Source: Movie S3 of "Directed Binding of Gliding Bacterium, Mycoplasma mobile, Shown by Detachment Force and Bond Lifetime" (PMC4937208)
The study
M. mobile is a small, wall-less, fish-pathogenic bacterium with a protrusion at one pole that moves over solid surfaces using leg-like structures that bind sialylated oligosaccharides. The authors use optical tweezers and avidin-coated beads to pull starved, resting cells off coated glass in different directions, and measure the force and time needed for detachment.

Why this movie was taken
It documents the motility of the strain used for the pulling experiments, gli521(S859R), which carries a serine-to-arginine substitution at residue 859 of Gli521, a surface protein essential for gliding. A separate movie shows the wild type. This is a single phase-contrast view with no fluorescent marker; cells appear dark on a grey background. The caption mentions no bead manipulation. There are 270 frames of 800 by 450 pixels; no clock or scale bar is visible in the first and last frames, and the frame interval, scale and exact surface coating are not stated for this movie.

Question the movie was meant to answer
How do cells of this mutant attach to and move on the surface?

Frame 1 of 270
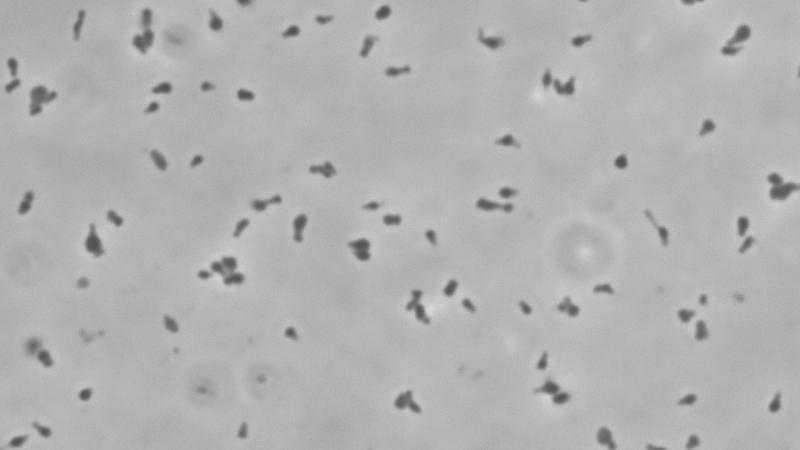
These are *Mycoplasma mobile* cells, wall-less and flask-shaped, with a membrane protrusion at the leading pole and the gliding machinery clustered around its neck. From other work, each of several hundred units there combines a Gli349 leg, whose foot binds sialylated oligosaccharides on the surface, with Gli521, thought to act as a crank passing force to the leg, and Gli123, which helps place both. An internal motor driven by ATP moves the legs through repeated cycles of catch, pull and release, carrying wild-type cells protrusion-first at a few micrometres per second. The S859R substitution lies in Gli521, so it might alter how force reaches the foot, or how readily a foot lets go, without removing the leg itself.

Most of the mutant cells lie in one sharp focal plane, consistent with attachment to the glass, while a few blurred, ringed objects are probably cells or debris above it. Many cells keep a broad body and one tapered end, so polarity looks intact; one has a long, thin extension, possibly a tail drawn out from the membrane. Others sit in small clusters, touching or adhering to each other. One frame cannot separate gliding from resting; that depends on whether cells now advance along their tapered ends.

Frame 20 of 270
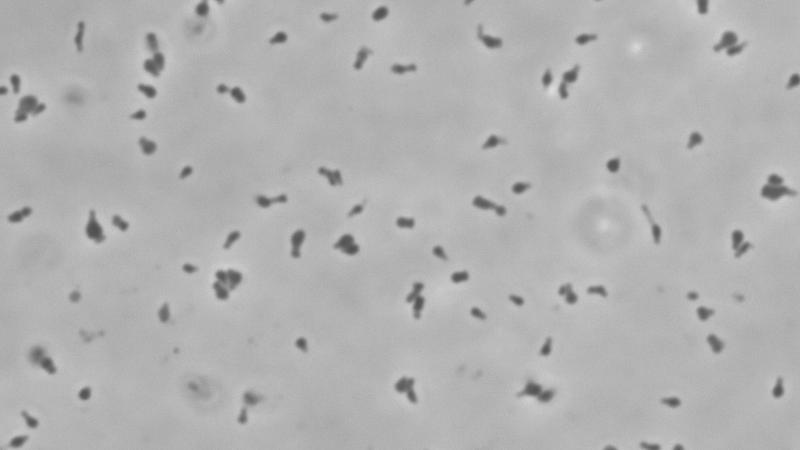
The mutant cells are gliding: S859R leaves the legs able to catch, pull and release. Most single cells advance by a little under a body length over these 19 frames, tapered end first, in steady progress rather than one jump. Neighbours travel in different directions, so flow or stage drift cannot explain it. Gli521(S859R) must therefore still pass enough force to Gli349 to drive movement. The step per frame is only a little over half that in the companion wild-type movie, but neither frame interval is stated, so slower gliding is suggested rather than shown.

Motility is uneven. The large flask-shaped cell already moves neck-first, somewhat slower than the singles, while some rounded cells stay almost in place, perhaps because their legs are poorly coordinated or bound without net pull. The long-tailed cell does not travel, but its body swings sideways by about a third of a body length as the tail steepens, so it is held without being locked to the glass. Others turn as they go, and members of several clusters shift against one another; one cell leaves a cluster while two singles converge, so some contacts are transient. One ringed object drifts in and sharpens beside a gliding cell, probably a suspended cell settling toward the glass; whether its feet have bound is unclear.

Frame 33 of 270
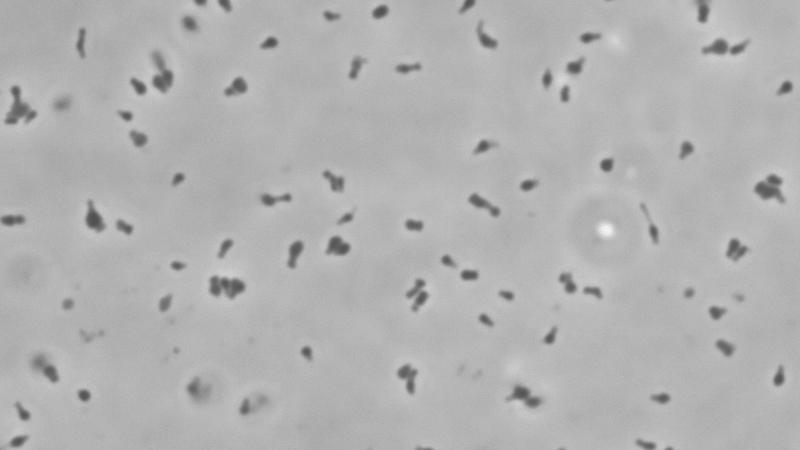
The mutant's legs keep cycling without a visible pause: many single cells advance about half a body length, steadily and in different directions. The large flask-shaped cell keeps creeping neck-first, so its machinery is producing net pull. Some rounded cells and the long-tailed cell barely shift.

Where cells touch, each machine probably keeps pulling along its own axis, so clusters deform. One compact group opens into a row, a small cell swings around its larger partner, and two touching cells separate; those contacts give way under gliding force. In another cluster, the upper cell blurs while its neighbours stay sharp, so it has probably tilted or lifted off the glass, still held by a neighbour.

A suspended cell drifts and changes orientation without coming into focus. This tumbling, probably Brownian motion plus flow, contrasts with the steady, in-focus paths of cells whose feet are bound.

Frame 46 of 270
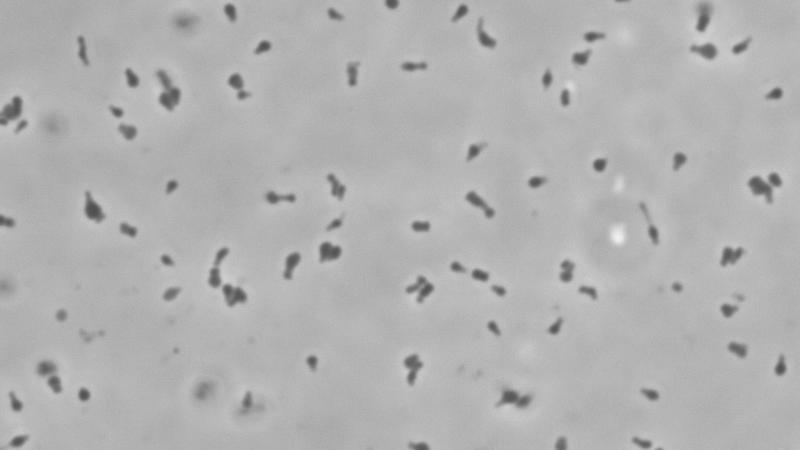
The mutant cells keep gliding at about the earlier pace: many singles advance roughly half a body length, tapered end first, much as over the last stretch. That suggests many Gli349 feet share the load, so individual releases do not stall the cell. The large flask-shaped cell continues neck-first, while the long-tailed cell stays nearly fixed.

Contacts between cells are remodelled by pull on the glass. The opened row now splits: one part swings toward a separate elongated cell and touches it end to end, while the other moves away. Another large cell glides off neck-first from its touching neighbour. In the pair noted earlier, the small cell keeps circling its larger partner, passing beneath it to the other side; a persistent contact probably turns its propulsion into rotation.

The blurred cell in the upper cluster sharpens as it changes angle, then partly blurs again, supporting a tilting cell held by its neighbours rather than one that has been lost from the surface.

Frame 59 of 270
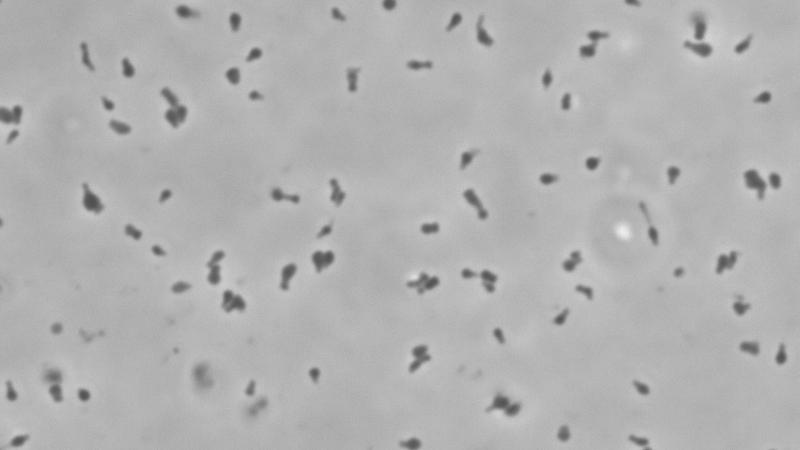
Gliding both breaks and makes contacts among the mutant cells here. The small cell that circled its large partner glides off tapered end first, opening a clear gap; its own pull was probably enough to break the adhesion. Elsewhere, gliding brings cells together, as two neighbours converge on a third and the three form a compact group.

Near the upper edge, a suspended cell comes close to the glass: its blurred image sharpens into a flask shape with the tapered end visible. Yet it keeps jittering and turning from frame to frame, with no lasting direction, unlike the straight paths of the gliders. Coming into focus therefore shows that it is near the surface, not that its feet have caught.

The tilted cell in the three-cell cluster comes into focus as the group shifts, probably brought flatter onto the glass. Singles keep about their earlier pace, while the long-tailed cell remains nearly fixed, so S859R still supports continuous leg cycling with marked variation between cells.

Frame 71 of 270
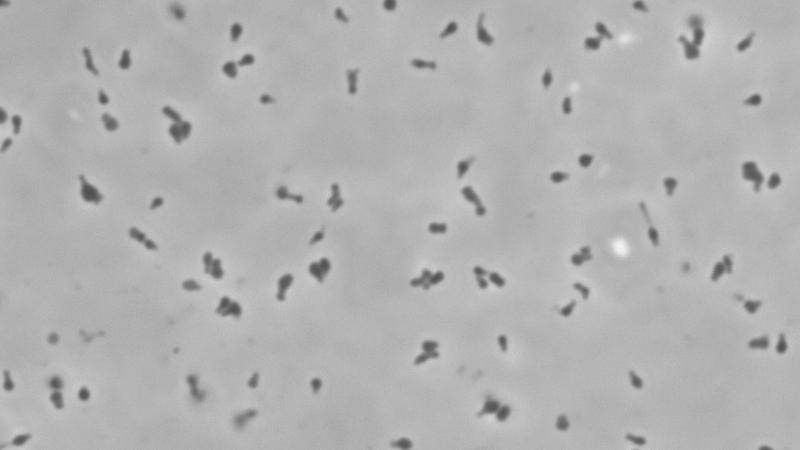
Gliding mainly brings the mutant cells together over this interval. Several pairs close their gaps steadily, and a small cell and a two-lobed neighbour move toward each other until they form a row. A tapered single also meets a rounder cell, while elsewhere a touching pair separates. Contact therefore seems to follow from each cell's heading, with no sign of directed attraction.

Once cells touch, continued pull on the glass probably rearranges them: one column folds as its upper cell swings alongside its partners. A heart-shaped pair with a rod-like cell attached travels about a body length, roughly one and a half times as far as nearby singles, so adhesion need not slow propulsion. The two members of the pair lie side by side and may pull in the same direction.

The cell near the upper edge shifts and blurs again, as expected for a suspended cell moving up and down near the glass. Two other suspended cells change orientation and sharpen only partly, so capture is not established. The long-tailed cell stays nearly fixed.

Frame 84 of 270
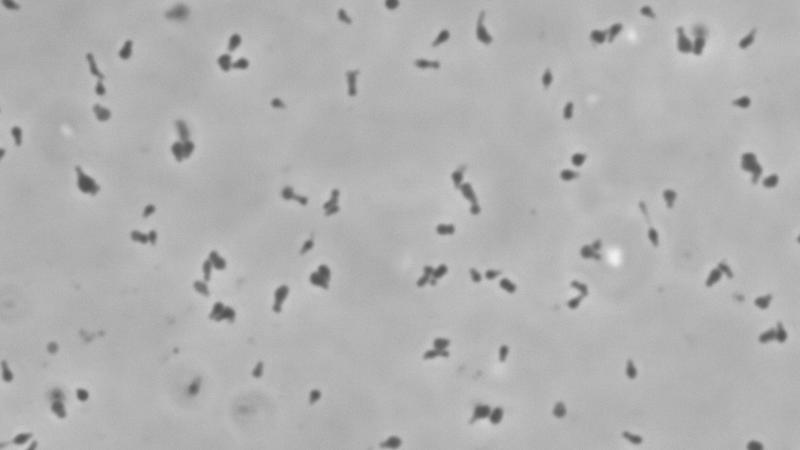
The mutant cells keep their grip on the glass while gliding, but contact with other cells can leave one poorly seated. In a three-cell cluster, two cells stay sharp and advance together while the elongated third progressively blurs, swings nearly crosswise and then upright. Its far end has probably lifted, leaving it held by its neighbours, as its own feet would otherwise resist such a swing.

Gliding both builds and breaks groups. A single closes on a touching pair to make a trio, and a tapered cell reaches the end of an elongated one. Elsewhere, a compact pair opens until one member meets a passing single, while another trio spreads into three separate cells. Adhesion between cells therefore still yields to their pull.

The two suspended cells lower in the field turn and fade out of focus, arguing against capture, and the cell at the upper edge blurs and keeps turning, as a free cell would. The large flask-shaped cell continues neck-first; the long-tailed cell still barely moves.

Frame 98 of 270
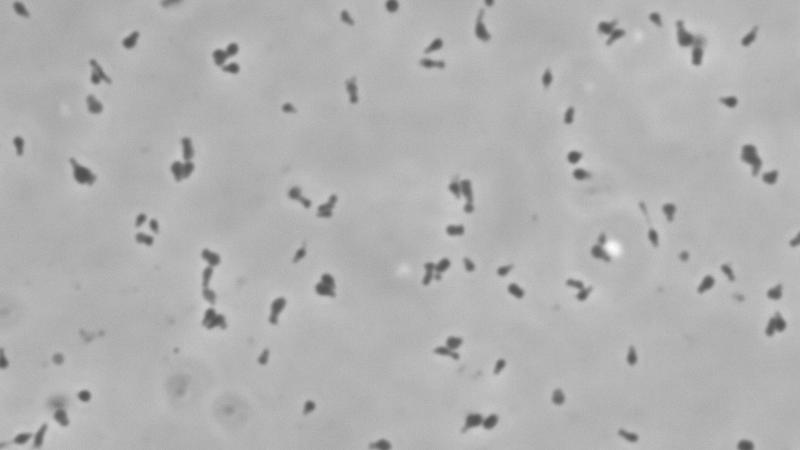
The poorly seated elongated cell in the three-cell cluster comes back toward the glass: it is most blurred early on, then sharpens, swings, blurs briefly and ends upright and in focus beside its advancing partners. Losing the plane was therefore reversible. Its feet may have rebound, but being dragged flat by its neighbours would look the same.

The mutant cells otherwise keep gliding steadily, and their pull reshapes contacts by sliding and hinging as well as separation. A small cell leaves the end of its pair while a nearby single approaches, and the bent column straightens into a chain. The end-to-end contact in mid-field folds until the cells lie side by side, and another pair slips past each other.

The two suspended cells drift the same way, but two cells are too few to tell weak flow from Brownian motion; attached cells keep their own headings. The blurred cell at the upper edge moves almost out of view without refocusing, which again fits a suspended cell. The long-tailed cell stays put.

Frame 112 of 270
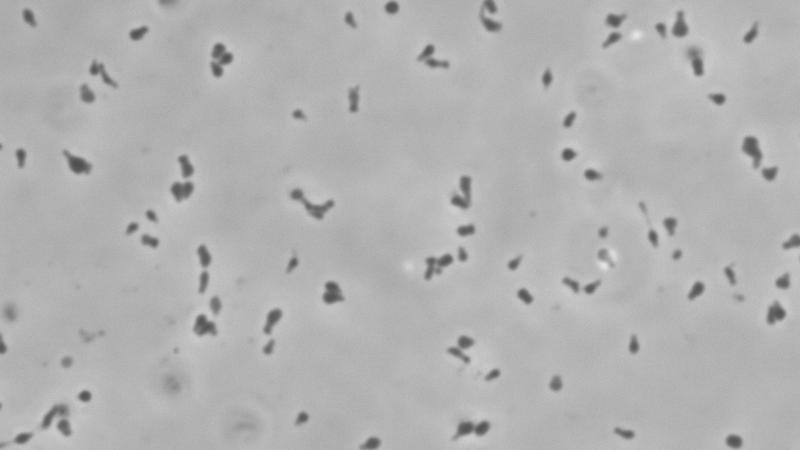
The mutant's steady pull keeps breaking some contacts while gliding closes others. The straightened chain fails: its upper two cells align while the third slips sideways toward the group at its base, as expected if each machine pulls along its own axis. A large flask-shaped cell near the upper edge glides off neck-first, leaving a sharp cell that carries a blurred one at its rear, and a hinged pair opens until it parts. Meanwhile, a pair's tapered end meets its neighbours to form a bent chain.

The three-cell cluster travels just over a body length, nearly twice as far as single cells, with its formerly lifted cell swinging but staying sharp. That favours a firmer hold on the glass, by its own feet or its partners, and shows that a passenger need not slow the pair that leads it.

The bright suspended object slides over a flask-shaped cell at the end. The cell pales but its outline stays crisp, so overlapping phase contrast explains the change better than tilting. The two suspended cells move apart, as Brownian motion would allow. The long-tailed cell remains fixed.

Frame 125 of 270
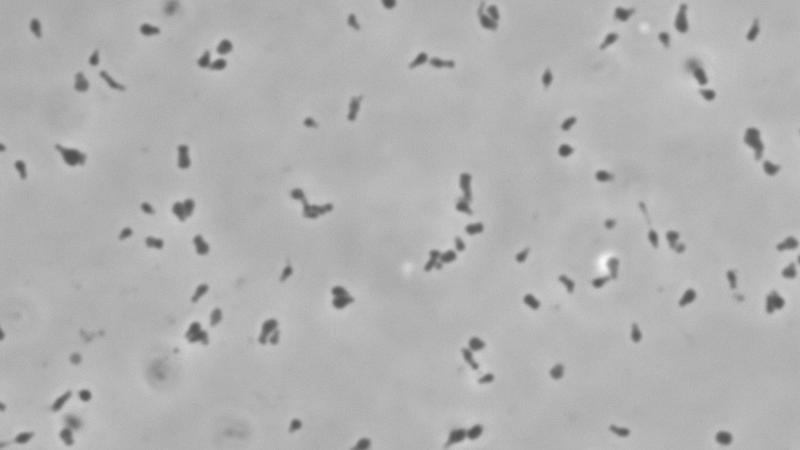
The mutant's machinery pulls neighbouring cells apart along their own axes, again breaking contacts gradually rather than by a sudden release. In the column left of centre, the two-lobed cell and the pair beneath it move in opposite directions and open a wide gap. Below them, an end-to-end contact parts as the lower cell turns oblique. Elsewhere a compact cluster loosens and a hinged pair straightens.

Meeting does not stop propulsion: a small cell reaches the end of a larger one, then keeps advancing until it lies alongside, probably because its feet still pull on the glass while the membranes slide. Another two cells converge near the long-tailed cell, which stays fixed.

The flask-shaped cell under the bright object turns and emerges dark and sharp, neck leading. It has kept gliding throughout, so its paling was overlap with the suspended object rather than loss of the glass. Nearby, a gliding cell leaves its partner and reaches it. The large flask-shaped cell on the left continues neck-first.

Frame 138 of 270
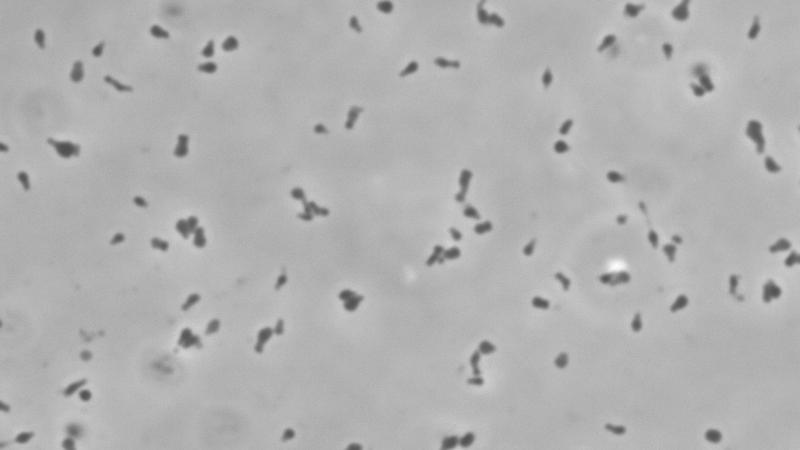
The mutant cells keep propelling themselves, and opposing headings now assemble as well as split groups. In the left half, the fast heart-shaped pair glides down as a two-lobed cell advances up to meet it. The gap closes steadily over several frames, so the contact needs no attraction, only intersecting paths. Nearby, the upper-left trio opens into three cells, a hinged two-cell contact parts, and a small cell slides off its larger partner. These adhesions probably remain weaker than the summed pull of many legs.

Contact also redirects cells. Beside the bright object, the flask-shaped cell swings gradually from upright into line with its neighbour while staying sharp. It was already turning as it glided, so its own pull may account for the swing, though its partner's drag could add to it. Near the still-fixed long-tailed cell, two touching cells slip past each other.

A suspended cell briefly sharpens, then blurs again without capture. The large flask-shaped cell continues neck-first.

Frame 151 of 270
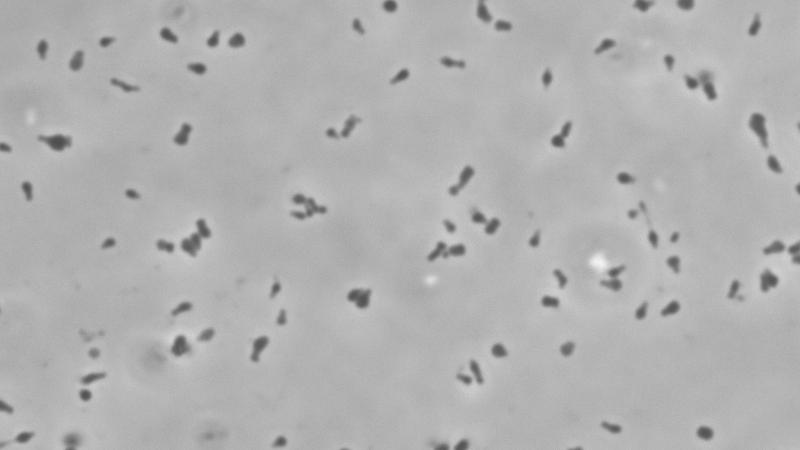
In the mutant, neighbours that pull in opposite directions slide along each other while still touching. In the compact left-hand cluster, the cell low on the right side climbs steadily past its two partners until only its lower end meets them, while they move the other way. Gradual shear without a jump suggests the wall-less membranes adhere weakly enough to slip while each cell's feet work on the glass.

Other contacts give way completely. The chain below mid-field loses its upper cell and the remaining two fold into a V, a small cell pulls away from its larger neighbour, and the two cells slipping past each other near the long-tailed cell now part. Crossing paths replace these contacts, as one cell leaves a pair's end and meets another.

Beside the bright object, the aligned cells hinge open in focus as that object drifts off, so it is probably not attached to them. The large flask-shaped cell continues neck-first; the long-tailed cell stays fixed.

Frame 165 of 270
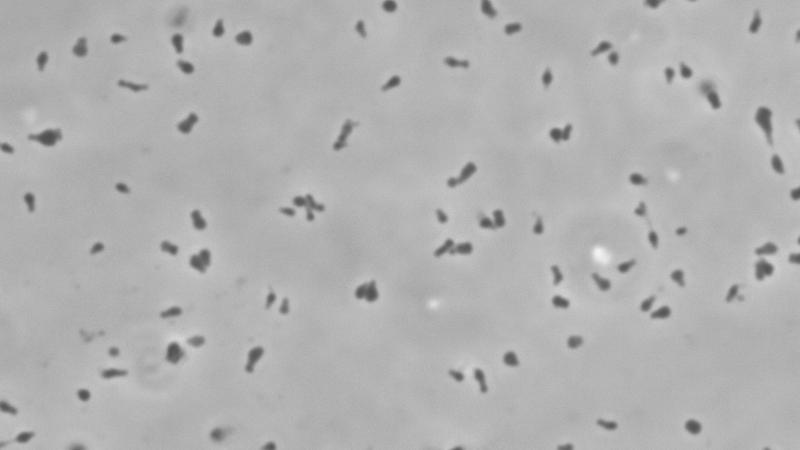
The shear in the left-hand cluster ends in separation: the mutant's climbing cell clears its partners about midway through this stretch, and the gap then widens steadily as the pair moves the opposite way. With no recoil visible when they part, the membranes were probably sliding past a weak adhesion rather than storing much tension. The aligned cells near the bright object also part, both in focus.

Continued pull on the glass builds new arrangements elsewhere. A small cell swings beneath the end of its neighbour until they form a straight column, while a hinged pair folds side by side. Toward the upper right, a cell leaves a partner that carries a blurred cell at its rear and glides up beside another single. Two tapered singles pass in opposite directions without joining, so proximity alone does not make a contact.

The long-tailed cell stays fixed even as a small cell reaches its tail tip. Beside a tapered cell near the upper edge, a small suspended cell darkens out of the background and sharpens, so it has come down close to the glass; it shows no steady travel yet. Another, near the lower edge, darkens but remains blurred, so capture is not shown.

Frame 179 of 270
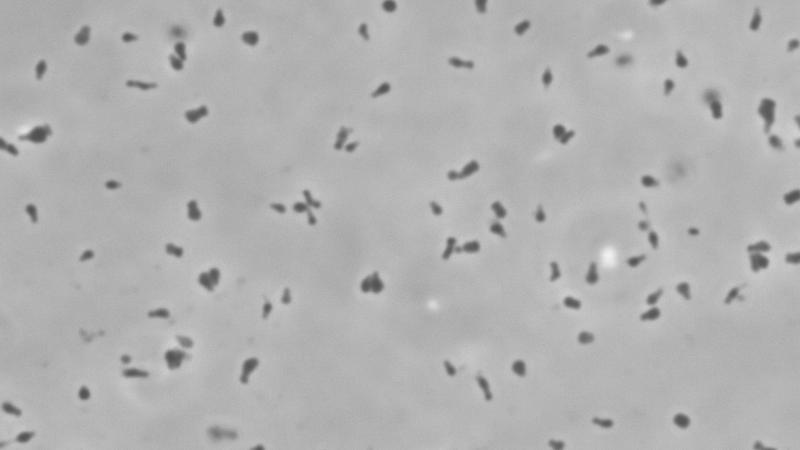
Mutant cells on the glass and cells above it move in plainly different ways here. In the upper right, the small cell beside a tapered one jumps to and fro, turns over and alternately blurs and sharpens, stepping about four times as far per frame as a glider yet gaining little ground. This is Brownian motion near the surface, by a cell that came in from suspension, rather than release of a bound one.

Most cells keep pulling. The small cell at the tail tip travels down the tail toward the long-tailed cell's body, which stays fixed. It may be gliding alongside, using the glass, or following the tail membrane. Two singles nearby part in opposite directions, a side-by-side pair slides into a column, and another small cell swings out of its column. The large flask-shaped cell on the left continues neck-first as its tip nears an incoming cell.

Among the suspended objects, one bright spot fades and reappears as a dark blur. Phase contrast can reverse with depth, so it is probably a suspended cell changing height, not yet captured.

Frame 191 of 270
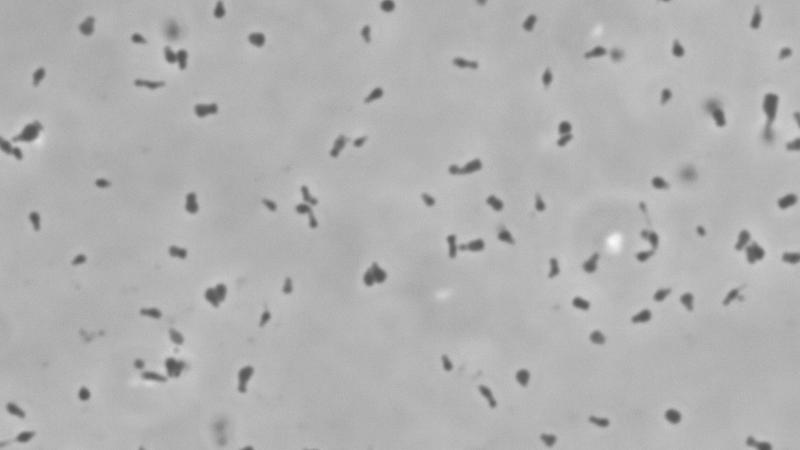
The small mutant cell completes its run down the tail and reaches the long-tailed cell's body, while a second cell glides up to the body's other end; the body stays put. Both arrive gradually, and the incoming pull does not dislodge it, so it is probably held firmly, though which feet or adhesions hold it is unclear. The large flask-shaped cell on the left also brings its tip against the incoming cell.

Off-axis pull makes other contacts hinge. In the compact right-hand cluster, the upper cell swings steadily from crosswise to oblique while one end stays against its partners. At the upper right, a small cell swings beneath a large tapered cell's neck and blurs late, so it has probably tilted upward. Several pairs separate in focus.

The small suspended cell near the top drifts back beside the tapered cell, sharpens briefly and blurs again. Its irregular steps show neither gliding nor a lasting hold on its neighbour.

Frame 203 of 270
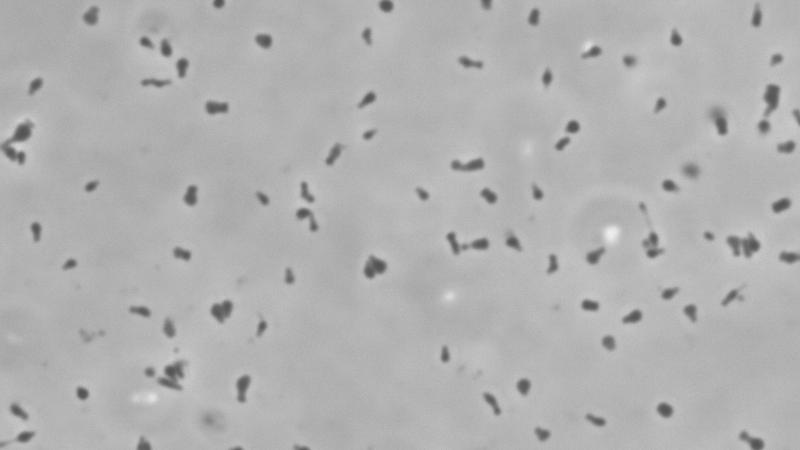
The mutant's off-axis pull keeps swinging touching cells. In the compact right-hand cluster the upper cell turns steadily from oblique to nearly upright, and the three cells open into a row, still touching. At the long-tailed cell, one arrival slips down beside the body while the other tucks beneath its end; the body stays put, so being pushed or pulled on by two gliders still does not free it.

The small cell under the large tapered cell's neck sharpens, so its tilt was reversible; its feet may have caught again.

The small suspended cell near the top wanders away from the tapered cell, turning and only partly sharpening. Their separation shows that the neighbour was not holding it, and its irregular steps still look like diffusion rather than gliding.

Elsewhere, several contacts part in focus. In the upper-left pair, one cell glides toward an incoming single as its partner leaves. S859R gliding therefore continues unabated.

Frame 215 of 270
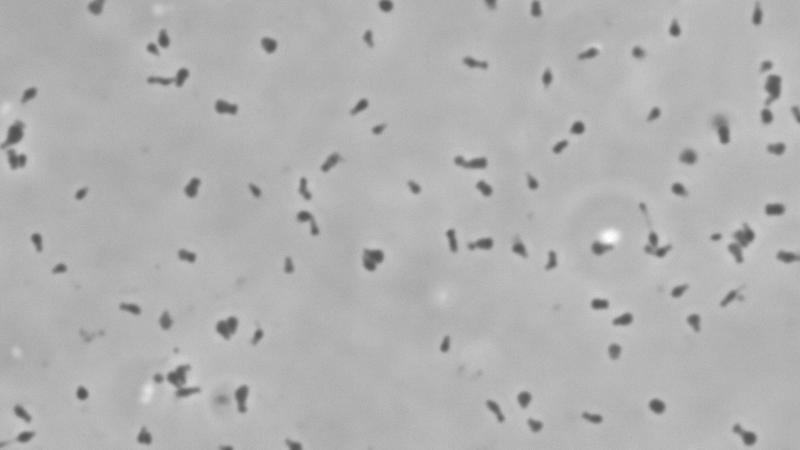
The mutant's opposed pulls now shear the compact right-hand cluster: the cell on its left slides steadily toward the lower edge while its two partners move the other way, so the row becomes staggered but stays joined. The gradual slip again fits weak membrane adhesion yielding to feet working on the glass.

The small cell wandering near the top sharpens but still jitters and turns, so being in the focal plane does not show that its feet have caught. The glider that has carried a blurred cell at its rear since early in the movie still leads it, somewhat slower than lone cells, evidence that one machine can tow a poorly seated neighbour for a long way.

Gliding also remakes contacts. A flask-shaped cell reaches the end of an elongated one at upper left, while a mid-field chain parts and two small cells separate from the large flask-shaped cell. The long-tailed cell stays fixed as the arrival beneath it shifts sideways. Two suspended cells darken, one near the upper right coming almost into focus, but capture remains unproven.

